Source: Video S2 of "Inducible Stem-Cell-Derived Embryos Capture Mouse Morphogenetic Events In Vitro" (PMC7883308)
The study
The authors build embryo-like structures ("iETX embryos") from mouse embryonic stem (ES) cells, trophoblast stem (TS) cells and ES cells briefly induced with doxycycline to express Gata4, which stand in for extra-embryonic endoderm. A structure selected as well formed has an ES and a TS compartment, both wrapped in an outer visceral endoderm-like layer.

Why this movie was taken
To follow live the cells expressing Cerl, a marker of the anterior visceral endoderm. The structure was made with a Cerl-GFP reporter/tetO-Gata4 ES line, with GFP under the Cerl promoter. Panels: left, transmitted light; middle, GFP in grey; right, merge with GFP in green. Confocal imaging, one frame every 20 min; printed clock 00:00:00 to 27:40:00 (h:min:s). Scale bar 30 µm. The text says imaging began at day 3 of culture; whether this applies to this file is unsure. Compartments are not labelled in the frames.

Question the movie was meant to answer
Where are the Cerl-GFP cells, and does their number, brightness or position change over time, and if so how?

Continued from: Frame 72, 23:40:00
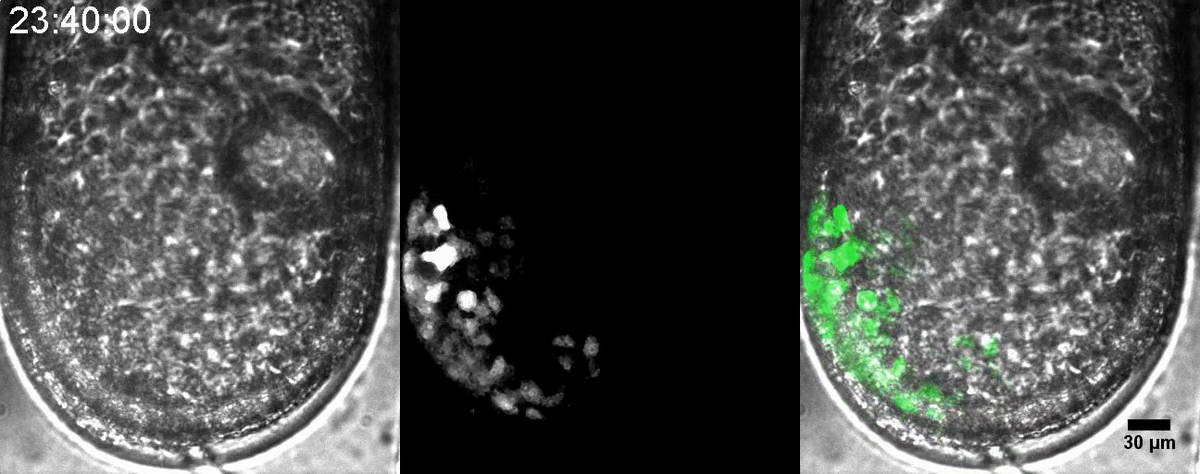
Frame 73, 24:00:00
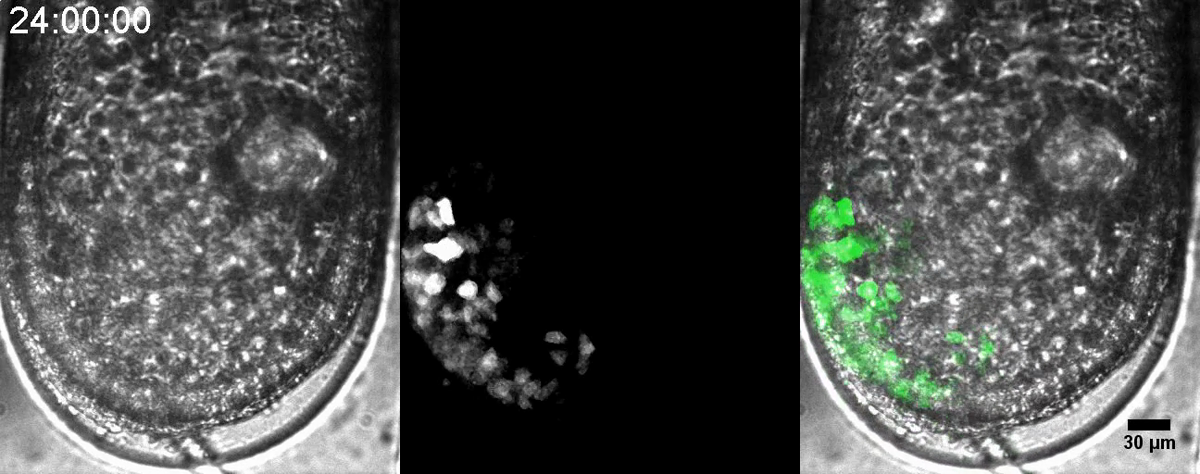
The distal end of the presumed ES lobe pulls back from the well wall, carrying nearby Cerl-positive cells with it rather than showing a new phase of migration. The tip cluster rises about 10 µm and the mid-flank cells about 7 µm. The brightest pair rises only 3-5 µm, while the arm's upper end and the oval body near the waist hardly move. This graded shift points to the lobe shortening or tilting, perhaps through contraction of the tissue or release of its contact with the wall. The arm's distance from the tip therefore shrinks without the Cerl cells retreating.

The wall gap reopens mainly on the Cerl-negative flank, where the freed surface again shows a continuous rim without GFP, supporting asymmetric Cerl expression in the VE-like layer.

The two brightest bodies stay separate. Just below them, an angular cell becomes rounder and brighter, through shape change, rising GFP or focus. The compact inner cell stays round and undivided, leaving mitotic rounding unconfirmed.

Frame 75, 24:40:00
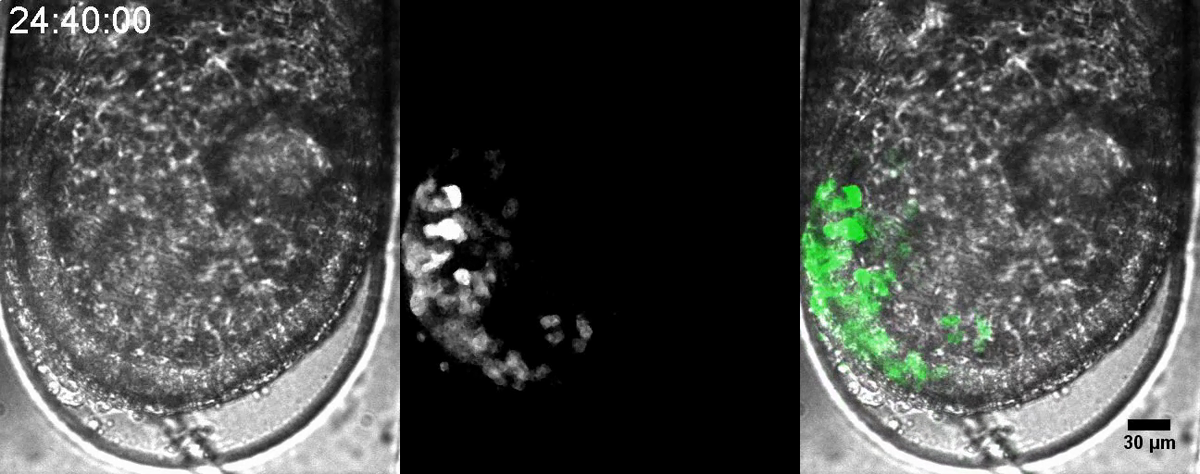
The presumed ES lobe keeps pulling back from the well wall, and the Cerl-positive cells ride with it. In the last note this shift was graded and mostly spared the upper cells; now it reaches them too, and the two brightest bodies rise about 11-14 µm, mostly after 24:20 for the upper one. The tip and the pair on the lobe's face rise about 10-11 µm and the tip cluster about 15, so the arm still ends roughly 165 µm above the tip: this is not clear migration. The oval body near the waist hardly moves, so lobe shortening or tilting fits better than a slide of the whole structure.

The rounded cell below the brightest bodies becomes a slanting, elongated one and closes slightly on them, consistent with local cell rearrangement. The compact inner cell turns briefly lobed, then smaller and dimmer, without two clear daughters, so division remains unproven. Faint Cerl-positive cells beyond the arm become easier to see, through rising promoter activity or focus.

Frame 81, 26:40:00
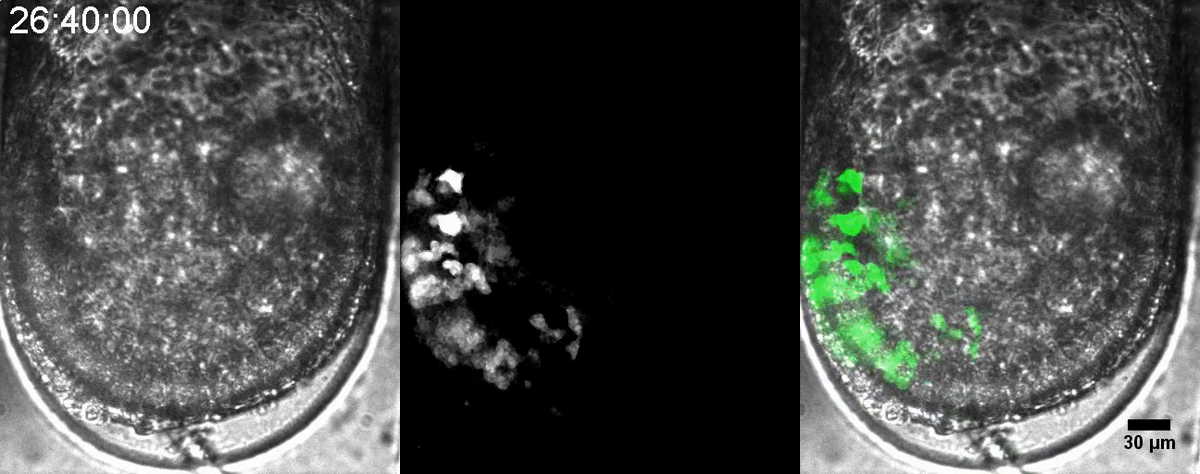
The Cerl-positive cells hold or gain ground toward the extra-embryonic side while the presumed ES lobe expands the other way, back toward the well wall. The upper of the two bright bodies gains about 10 µm, in small early steps and again after 26:20, and the lower one only a few µm, so their spacing grows from about 25 to 32 µm. The unlabelled flank tissue meanwhile stays level or moves about 6 µm distally, and the tip bulges about 10 µm. Stretching over an expanding lobe could spread the cells, but would not by itself lift the upper one, so slow migration is the better explanation; movement at another depth cannot be excluded. The patches on the lobe's face and the tip cluster hardly change height even though the tip moves away from them. Distance from the tip therefore overstates any advance.

Within the domain, a gap opens between brighter flank cells and a dimmer distal group, probably through neighbour rearrangement, though focus may contribute. The patches on the face become longer and thinner, as flattening or stretching cells would. Cerl expression remains confined to the same side.

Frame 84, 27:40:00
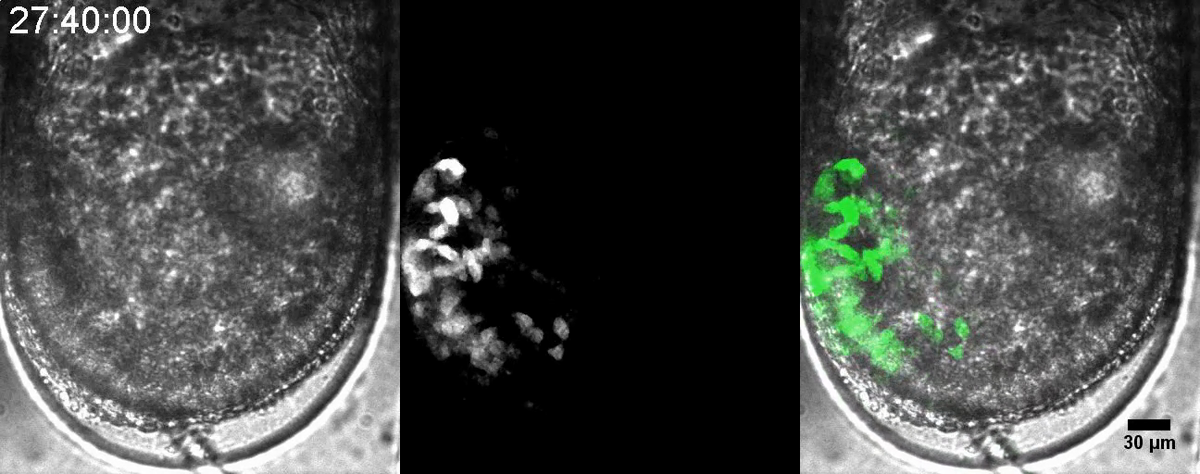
The Cerl-positive cells climb again toward the extra-embryonic side, and migration within the VE-like layer is the likelier cause. The two brightest bodies gain about 8-10 µm in this hour, mostly before 27:00 for the lower one and also after 27:20 for the upper one, and dimmer distal cells rise 6-9 µm. The unlabelled tissue of that flank does not rise with them, and the interior turns by only about one degree in the plane of view, enough to lift the flank some 2 µm. The rate is close to that of AVE cells in embryos (about 7 µm/h [PMC2914637]). The patches on the lobe's face shift about 10 µm toward the Cerl flank with little gain in height. The bright bodies stay about 30 µm apart, so their earlier spreading has stopped.

Locally, cells below them lengthen and link into a curved file around a Cerl-negative gap, consistent with neighbour exchange. The face patches become more compact, so their thinning at 26:40 was not lasting flattening.

Over the movie, Cerl expression brightens, persists and becomes a one-sided domain. Turning and tilting dominate its movement up to about 17:40; afterwards bright flank cells climb in bouts (18:20-19:20, 22:00-23:40 and this hour) while the tissue around them does not, which favours collective migration. Arrival at the compartment boundary remains unproven.

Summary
This embryo-like structure has two lobes. Its VE-like outer cells probably enclose an ES (epiblast-like) lobe and a TS lobe. In embryos, Cerl-expressing VE cells secrete a Nodal/BMP antagonist, then move to one side and help set the anterior-posterior axis.

At 00:00 Cerl-GFP formed a dim, slightly uneven crescent at the ES lobe's tip. It brightened about tenfold by 03:40, reporting sustained promoter activity. The structure then probably turned (05:20-09:40, with an abrupt step by 05:40), carrying Cerl cells to the other flank. From 13:40 the domain extended along that flank while the lobe grew, filled the well and lost its clear waist.

Movement at 17:00-17:40 was mostly tilt. Later, bright flank cells climbed in bouts (18:20-19:20, 22:00-23:40, 26:40-27:40) with a pause from 20:00 to 22:00; an apparent shift at 21:40 was a change of view. From 19:40 to 27:40 three flank cells rose about 45-65 µm relative to the well and a face cell about 12 µm, while tissue beside them in transmitted light hardly rose. By 27:40 the domain was a patchy, one-sided band. Its leading edge had gone from about 85 µm above the tip (13:40) to about 185 µm.

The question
Largely answered. Cerl-GFP cells lie in or near the outer layer of the presumed ES lobe, first across the tip (00:00), later mainly along one flank (13:40 to 27:40). Total brightness rises throughout, apart from a dip near 08:00 that viewing angle or focus probably explains; the brightest cells are saturated late on. More separate cells appear, for instance two and then four spots on the lobe's face by 22:20, but division, new expression and view cannot be separated, so the total number is uncertain. Position shifts from distal to lateral: at first mainly by turning and tilting, then probably by collective migration, in bouts near 10 µm/h, comparable to the roughly 7 µm/h reported for AVE cells in embryos [PMC2914637]. The study's own tracking movie follows cells of this structure from 19:40, and there too flank and tip cells move proximally. Without compartment markers, arrival at the ES/TS boundary is not shown.

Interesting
First, the tip largely loses Cerl-GFP: bright cells reach it at 20:00, but most end about 30-40 µm above it by 27:40. A tracked tip cell moves about 60 µm toward the Cerl flank and 45 µm proximally while distal tissue hardly shifts overall, so leaving is likelier than switching Cerl off. Moderately sure. 3D light-sheet tracking with a nuclear marker, or photoconverting tip cells, would test this and exclude turning.

Second, neighbouring Cerl cells differ strongly in brightness and rearrange, forming a curved file around a GFP-negative gap by 27:40. This could mean uneven promoter activity within a fluid epithelium. Fairly sure of the unevenness, less of exchange, although AVE cells exchange neighbours in embryos [PMC2914637]. A membrane label and a short-lived Cerl reporter would test both.

Third, an oval internal body with a dark surround, faint by 17:40 and distinct from about 20:20, shifts some 70 µm distally by 27:40 on the side away from the Cerl cells, then fades. It could be a cavity, a compact cell mass or part of the TS compartment; its opposite motion leaves some bending of the lobe possible. Low confidence. Optical sections with podocalyxin, laminin and ES/TS markers would identify it.

